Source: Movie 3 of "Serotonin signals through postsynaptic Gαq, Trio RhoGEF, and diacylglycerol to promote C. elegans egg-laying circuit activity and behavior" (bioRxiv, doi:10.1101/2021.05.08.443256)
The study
The authors use mutants, optogenetics, drugs and calcium imaging in adult C. elegans hermaphrodites to ask how the G protein Gαq and its two effectors, PLCβ and Trio RhoGEF, act in egg laying.

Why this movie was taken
It belongs to a set comparing animals without and with PMA, a phorbol ester that mimics the lipid diacylglycerol. This one shows a strong loss-of-function Trio RhoGEF mutant, unc-73(ce362). Worms sat on plates with 10 µM PMA or ethanol vehicle for about 1.5 to 2 h, then moved freely under an agar chunk while the stage was steered by hand to follow them. The vulval muscles express the calcium sensor GCaMP5 and the reference mCherry; colour shows their ratio, blue for low calcium and red for high (bar at lower right). Recordings ran at 20 frames per second for 10 min with a 20x objective; the movie's playback speed, scale and the arrangement of the two conditions are not stated. The first frame shows only the colour bar.

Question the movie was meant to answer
What does vulval muscle calcium look like in this mutant without and with PMA, and does it differ between the two?

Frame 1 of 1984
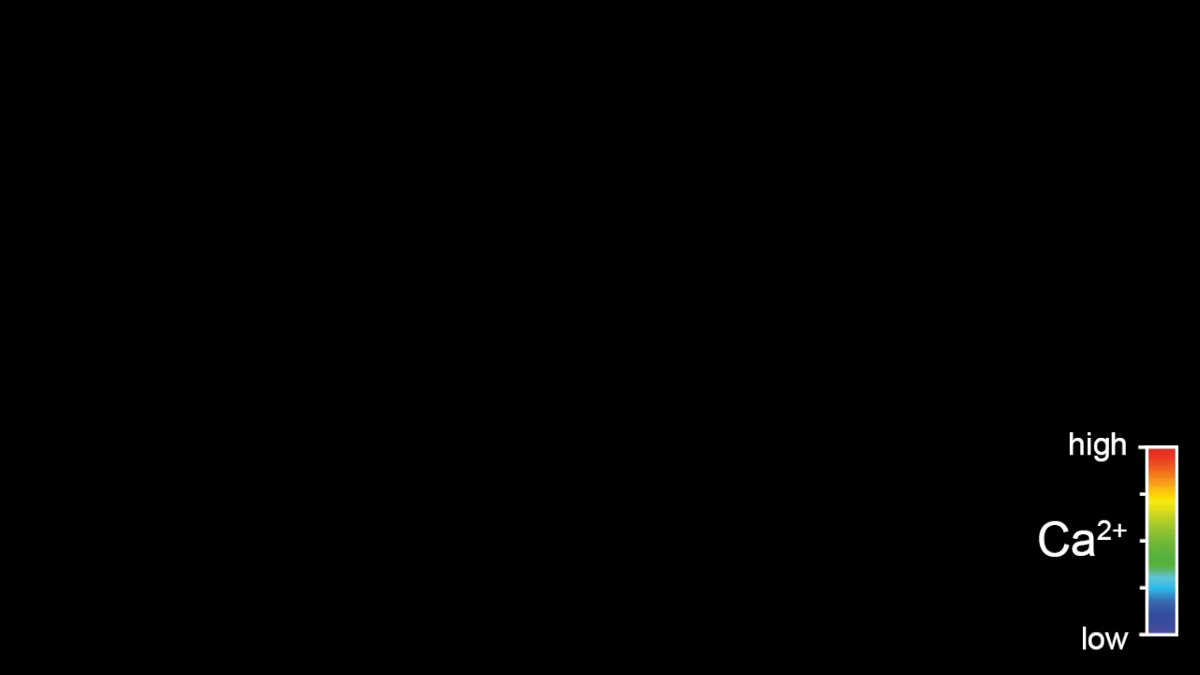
The vulval muscles open the vulva of the adult hermaphrodite so that eggs can be pushed out of the uterus. There are eight cells, four vm1 and four vm2, arranged around the slit in anterior and posterior groups. In wild type, the HSN neurons release serotonin and neuropeptides that raise their excitability, the cholinergic VC neurons synapse on vm2, and stretch from accumulated eggs also promotes activity. Roughly two-minute active phases alternate with quiet periods of about twenty minutes [PMC5142809]. In active phases, weak "twitch" calcium transients stay local, while strong transients across anterior and posterior muscles open the vulva.

Gαq (EGL-30) promotes this activity through two effectors. PLCβ (EGL-8) cleaves PIP2 into IP3 and diacylglycerol, which acts on targets such as UNC-13 and protein kinase C. Trio RhoGEF (UNC-73) activates Rho. The ce362 mutation lies in Trio's Rho-activating domain, not its Rac-activating one [PMC3280986], so PMA, standing in for diacylglycerol, tests whether the lipid arm can drive muscle calcium when the Trio-to-Rho arm is weak. Because mutation and drug act throughout the animal, any effect could arise in neurons, muscles or both.

No animal is in view yet, only the calcium scale, so the muscles' state is unknown in either condition.

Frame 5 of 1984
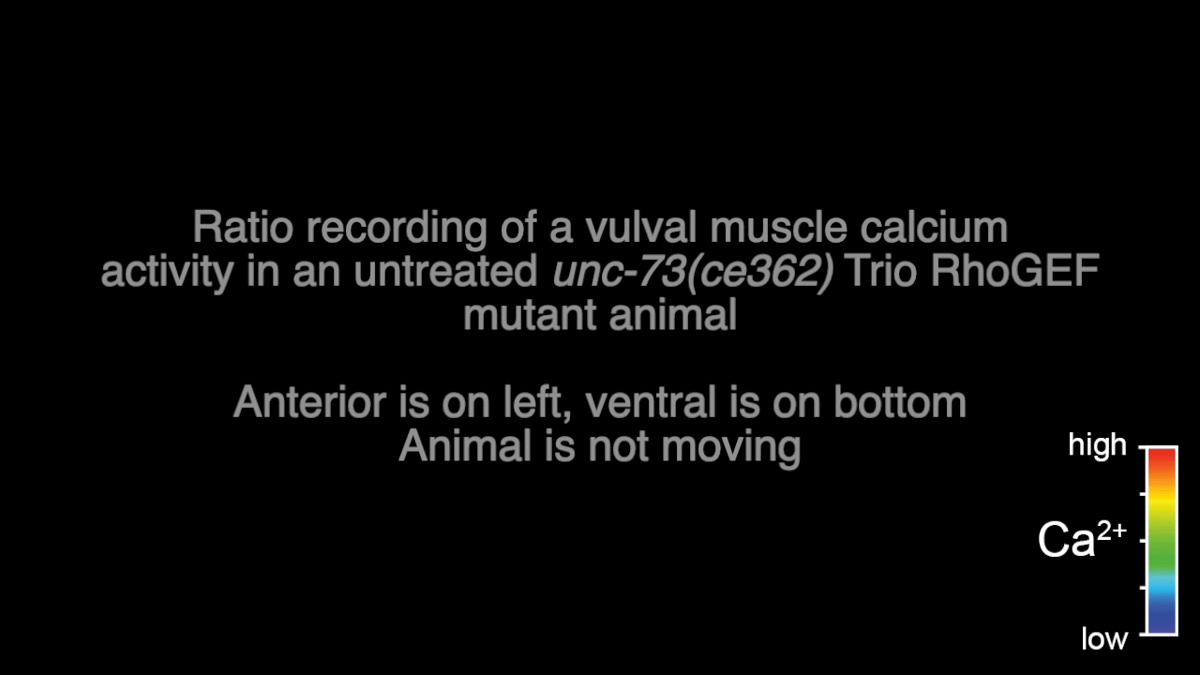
The movie begins with the mutant lacking added PMA, probably the ethanol control, so the two conditions appear to run in sequence. The muscles are not yet in view, and their calcium state is still unknown. The caption says this animal is not moving, which fits what is known from other work: Trio acts in neurons downstream of Gαq to promote locomotion, through Rho and NCA channels, and strong unc-73 loss nearly paralyses the worm.

The immobility matters for egg laying too. In wild type, vulval muscle transients tend to be timed to body bends, so a still worm probably lacks that rhythmic input, and low activity here could partly reflect lost locomotion as well as lost Trio in the egg-laying circuit. It also makes motion artefacts in the ratio less likely. With anterior to the left and ventral down, the anterior and posterior vulval muscles should lie on either side of the slit, allowing local twitches to be told from coordinated contractions.

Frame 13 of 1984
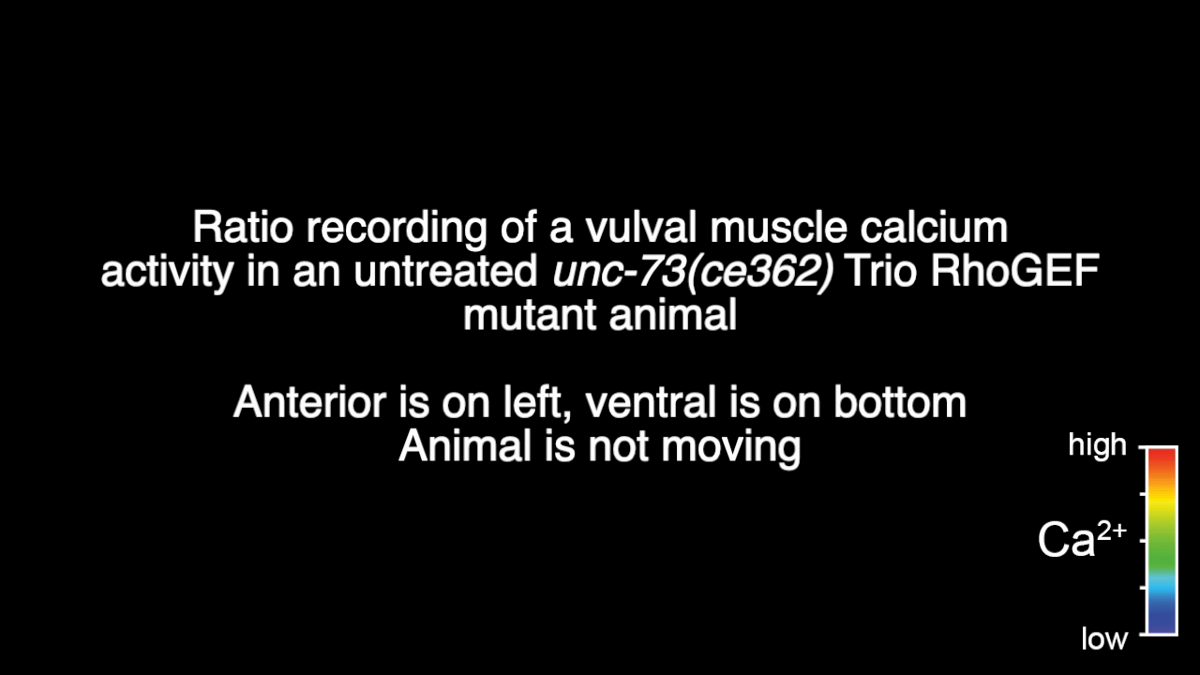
The mutant's vulval muscles are still out of view: only the title has become fully legible, so this interval says nothing yet about their calcium, and no active or quiet state can be assigned to the circuit.

Once the untreated animal appears, its resting ratio and any transients will be the baseline for PMA. With Trio signalling strongly reduced but PLCβ not mutated, the animal should still be able to make some diacylglycerol of its own. Sparse transients would therefore suggest that this natural supply is not enough to drive the muscles strongly without Trio. They would not prove it, because a short stretch could also fall within one of the long quiet periods seen even in wild type.

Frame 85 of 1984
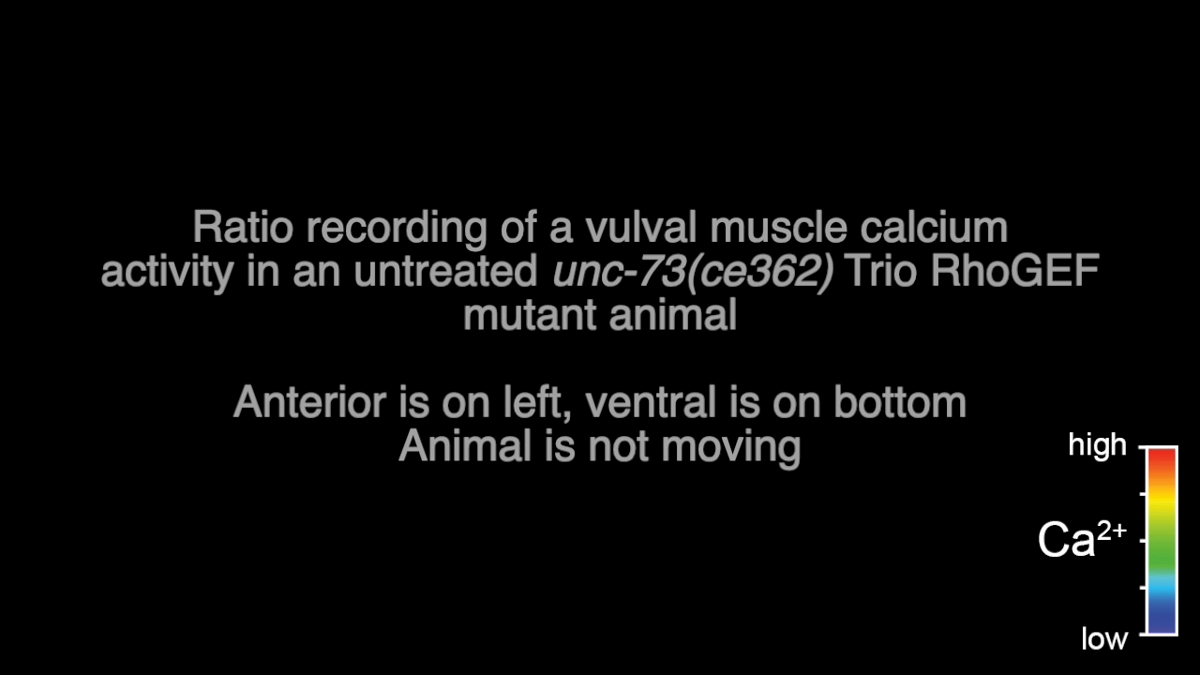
The untreated mutant's vulval muscles have still not appeared; only the title is fading, so this interval adds nothing about their calcium or about whether the egg-laying circuit is active or quiet.

When the recording starts, two readings will need to be kept apart. The resting GCaMP5/mCherry ratio reports the muscles' standing calcium, while brief rises above it report excitation, probably calcium entry through voltage-gated channels when HSN, VC or stretch-related input brings the cells to threshold. If losing Trio mainly lowers the circuit's excitability, transients should become rarer or stay confined to one muscle group, and the resting level need not change. The mCherry reference helps here, because a muscle that merely thickens or shifts in focus should change both signals together and leave the ratio nearly steady.

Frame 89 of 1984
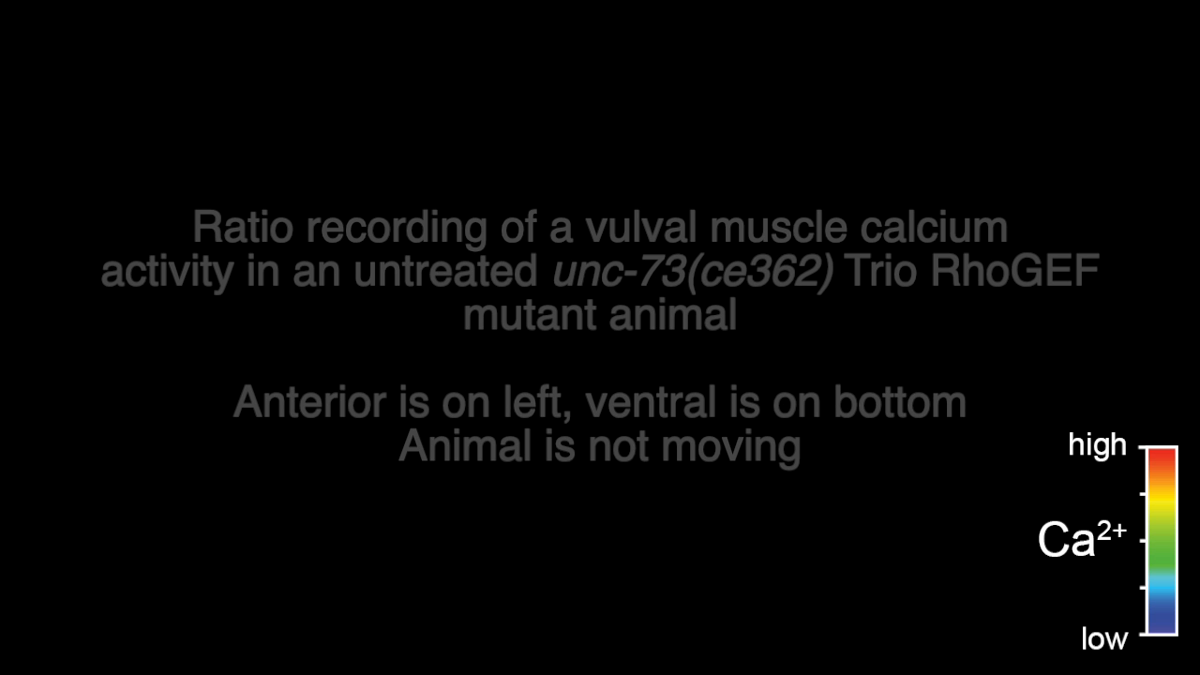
The untreated mutant's vulval muscles are still not in view. Only the title has faded further, so their calcium remains unknown, and the interval neither supports nor weakens the idea that losing Trio leaves the egg-laying circuit hard to excite.

One further factor will matter once the animal appears. A mutant that lays eggs poorly usually retains them, and in wild type a full uterus stretches the vulval muscles and promotes their activity. If this animal is carrying many eggs, its muscles may be receiving strong stretch input even while input from the neurons is weak. Silence despite that stretch would point to a deeper loss of excitability than silence in an empty animal, whereas occasional transients could reflect stretch rather than remaining Gαq signalling. The ratio signal alone may not show how many eggs are inside.

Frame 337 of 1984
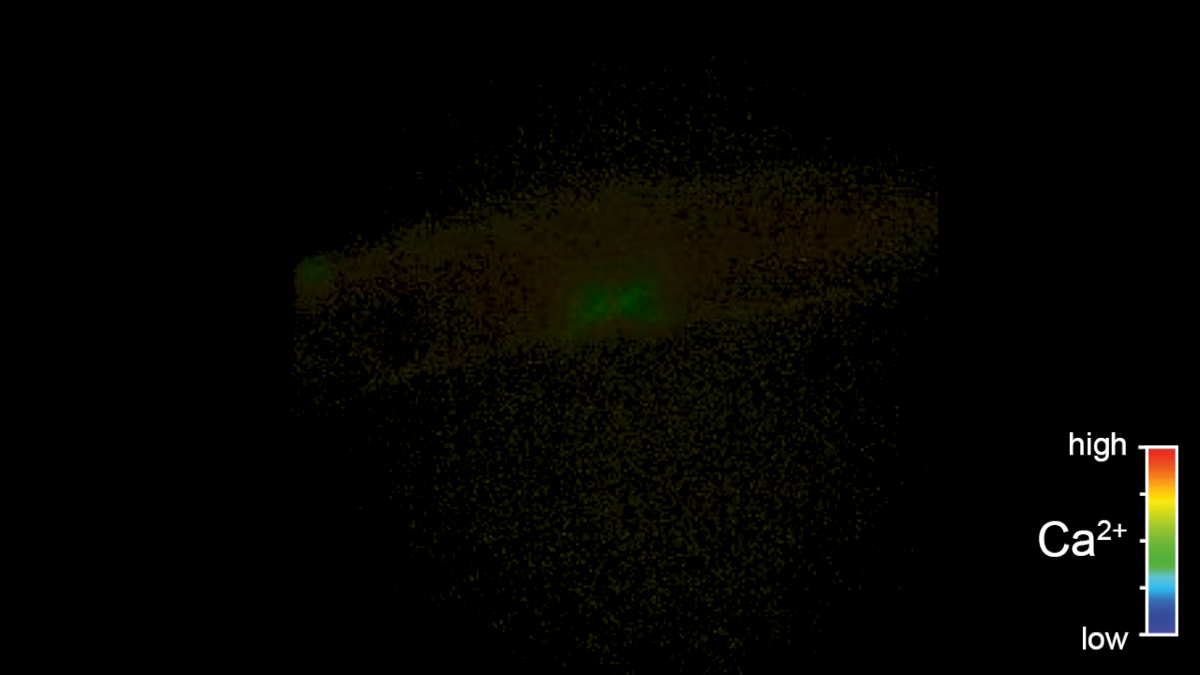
The untreated mutant's vulval muscles are now in view and look quiet. The anterior and posterior groups, flanking the vulval slit on the ventral side, hold a similar, steady lower-to-middle GCaMP5/mCherry ratio. Neither group visibly brightens alone, as in a twitch, nor do both rise together, as in a strong contraction. Their spacing and shape also stay constant, and the body barely shifts, confirming the reported immobility. The higher-looking ratios in the body and background come from dim signal and say nothing about muscle calcium.

The muscles probably remain below the threshold for opening voltage-gated calcium channels, which fits weak excitatory drive when Trio signalling is low. The same quiet would be expected in a wild-type inactive phase, and very brief twitches could have been missed. The lack of body bends may also remove rhythmic input, so this stretch sets the resting baseline but does not show where Trio acts.

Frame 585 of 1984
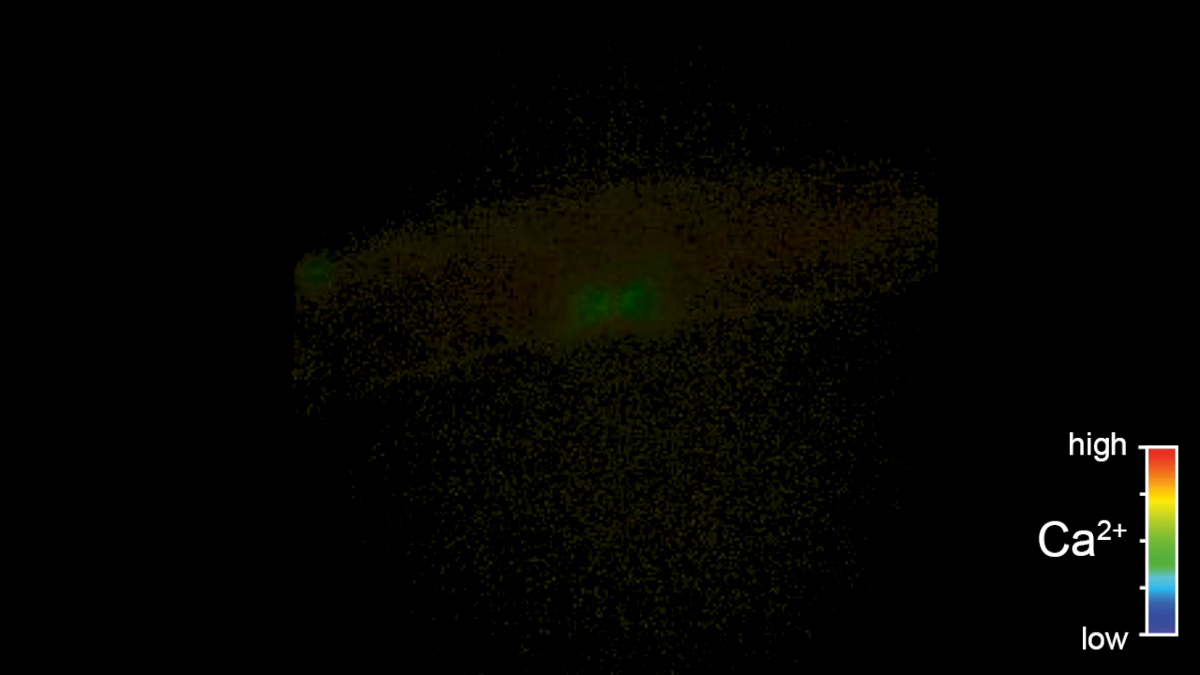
The untreated mutant's vulval muscles stay quiet. The anterior and posterior groups keep the same lower-to-middle GCaMP5/mCherry ratio, with no local twitch or joint rise beyond frame-to-frame flicker. The gap between them does not change and no egg emerges, so nothing suggests that the vulva has opened. The body also keeps its posture.

A level this steady suggests that the small calcium leak into the resting muscles is matched by pumping it out of the cytoplasm, with too little excitatory input to upset the balance. This longer silence modestly strengthens the idea that, with Trio signalling low, the animal's own diacylglycerol is not driving the muscles at this time. It still cannot separate weak release from HSN or VC neurons from less excitable muscles, or either from an ordinary inactive phase, and short twitches could have been missed.

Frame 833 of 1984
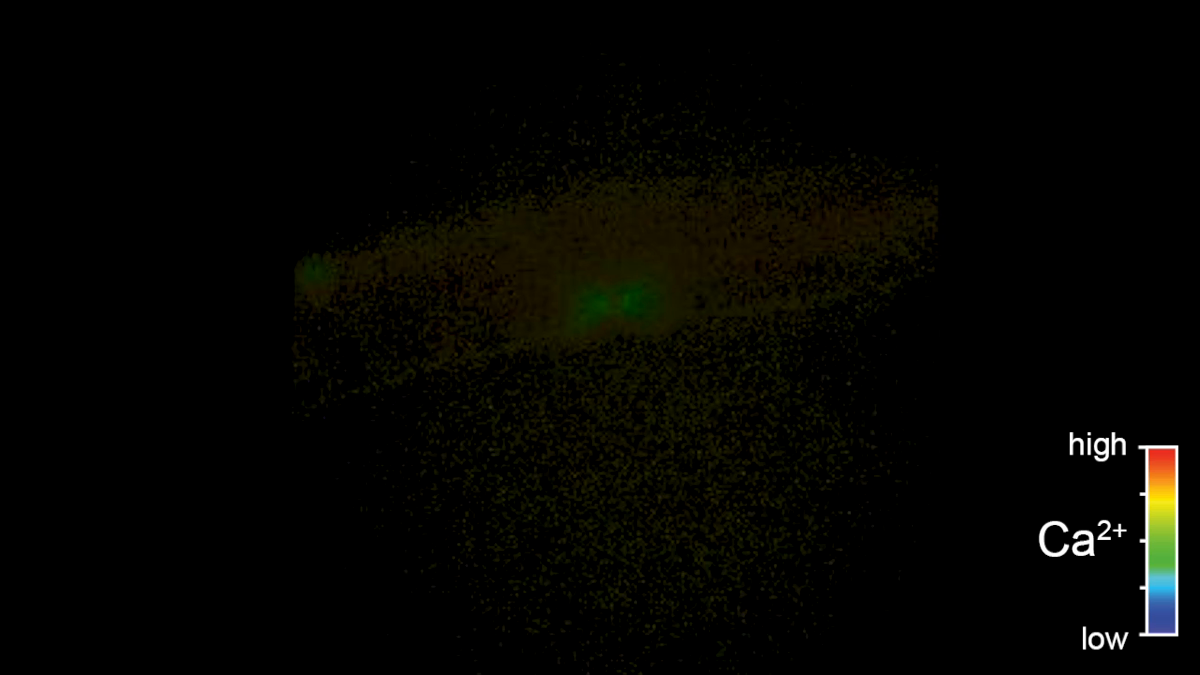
The untreated mutant's vulval muscles remain at rest. The anterior and posterior groups hold the same lower-to-middle GCaMP5/mCherry ratio on either side of the slit. Neither shows a twitch, they do not rise together, and no egg appears. The slight differences in their outline are no larger than the flicker between neighbouring frames, so they are not evidence of contraction, and the body keeps its posture.

What this stretch adds is persistence. In wild type, weak twitches can occur even outside active phases, so the lack of any visible twitch hints that excitation here rarely reaches threshold even locally, rather than just failing to spread across both groups. That would fit low excitability in the neurons, the muscles or both when Trio signalling is weak. Very brief twitches could still have been missed, and one animal cannot establish how rare they are.

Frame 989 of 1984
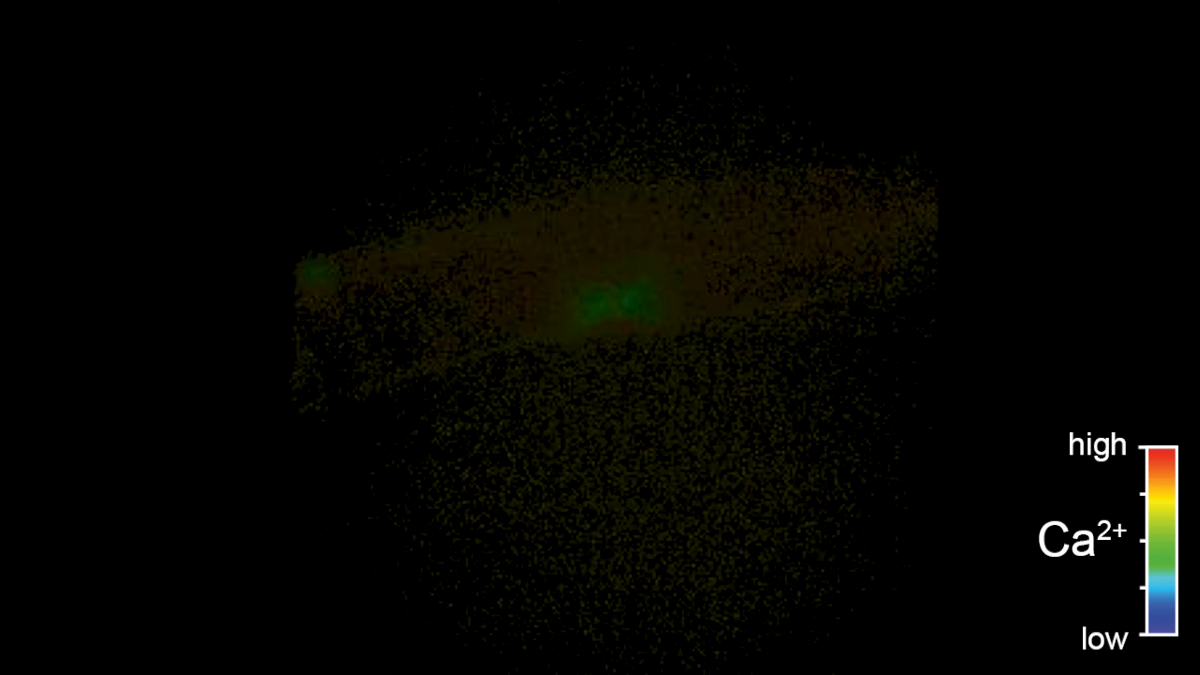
The untreated mutant's vulval muscles show no change: the anterior and posterior groups hold the same lower-to-middle GCaMP5/mCherry ratio, with no visible twitch or shared rise. The space between them and the body's posture also stay steady, and no egg appears. Their excitation therefore still seems to be below threshold, in line with low circuit drive when Trio signalling is weak, though an ordinary inactive phase remains possible.

Because this animal has not yet shown a transient, the silence alone cannot prove that its muscles are able to produce one. The mutation might leave the contractile and calcium-entry machinery working but under-driven, or it might impair the muscles' own response. The PMA-treated animal will help here: large transients there would show that muscles lacking most Trio signalling can still fire and that the sensor can report it, shifting the likely fault toward missing drive or lowered excitability.

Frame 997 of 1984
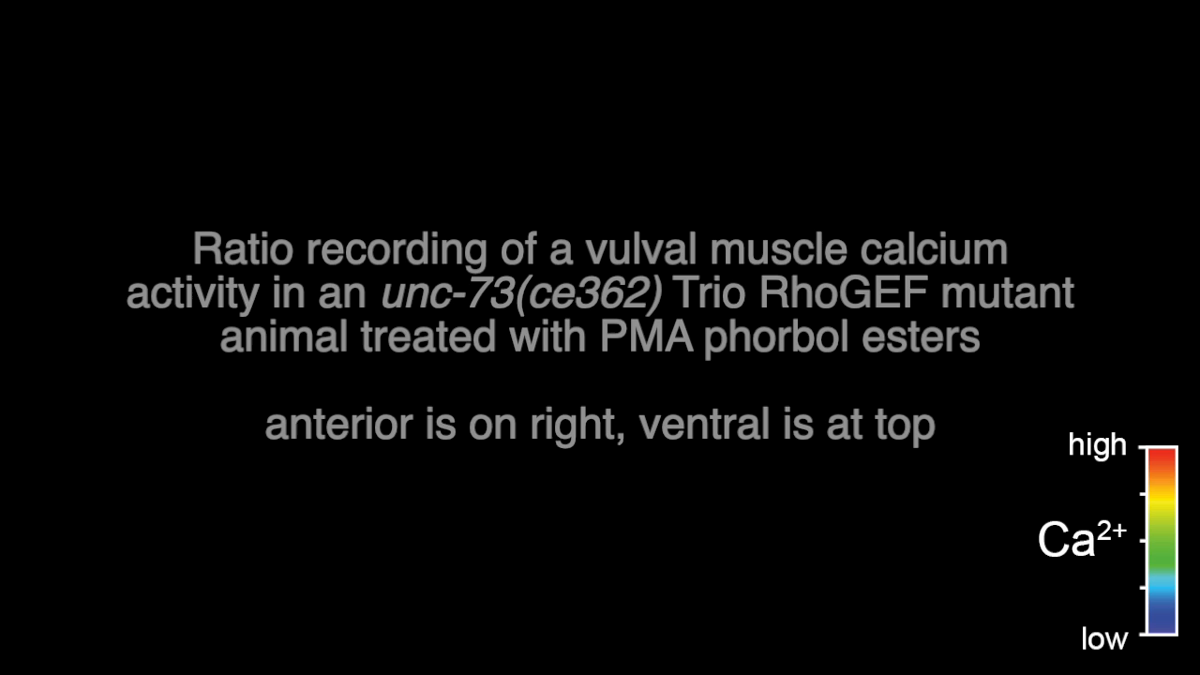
The untreated mutant's recording has ended without a visible transient, and its disappearance is an edit to black, not a fall in muscle calcium. The caption now introduces a PMA-treated mutant, confirming that the two conditions run in sequence. This second animal's muscles are not yet in view.

PMA binds the C1 domains of diacylglycerol targets such as UNC-13 and protein kinase C, bypassing Gαq and PLCβ. Unlike diacylglycerol, it is not removed by diacylglycerol kinase, so stimulation probably persists after 1.5 to 2 h. If Trio works in parallel with the lipid arm, PMA could restore strong transients; if those targets need Trio to excite the circuit, the muscles should stay quiet. Eggs laid during the treatment could also have reduced uterine stretch. The caption places anterior to the right and ventral up at the start, so the two muscle groups should be reversed relative to the control, though a moving animal may not keep that orientation.

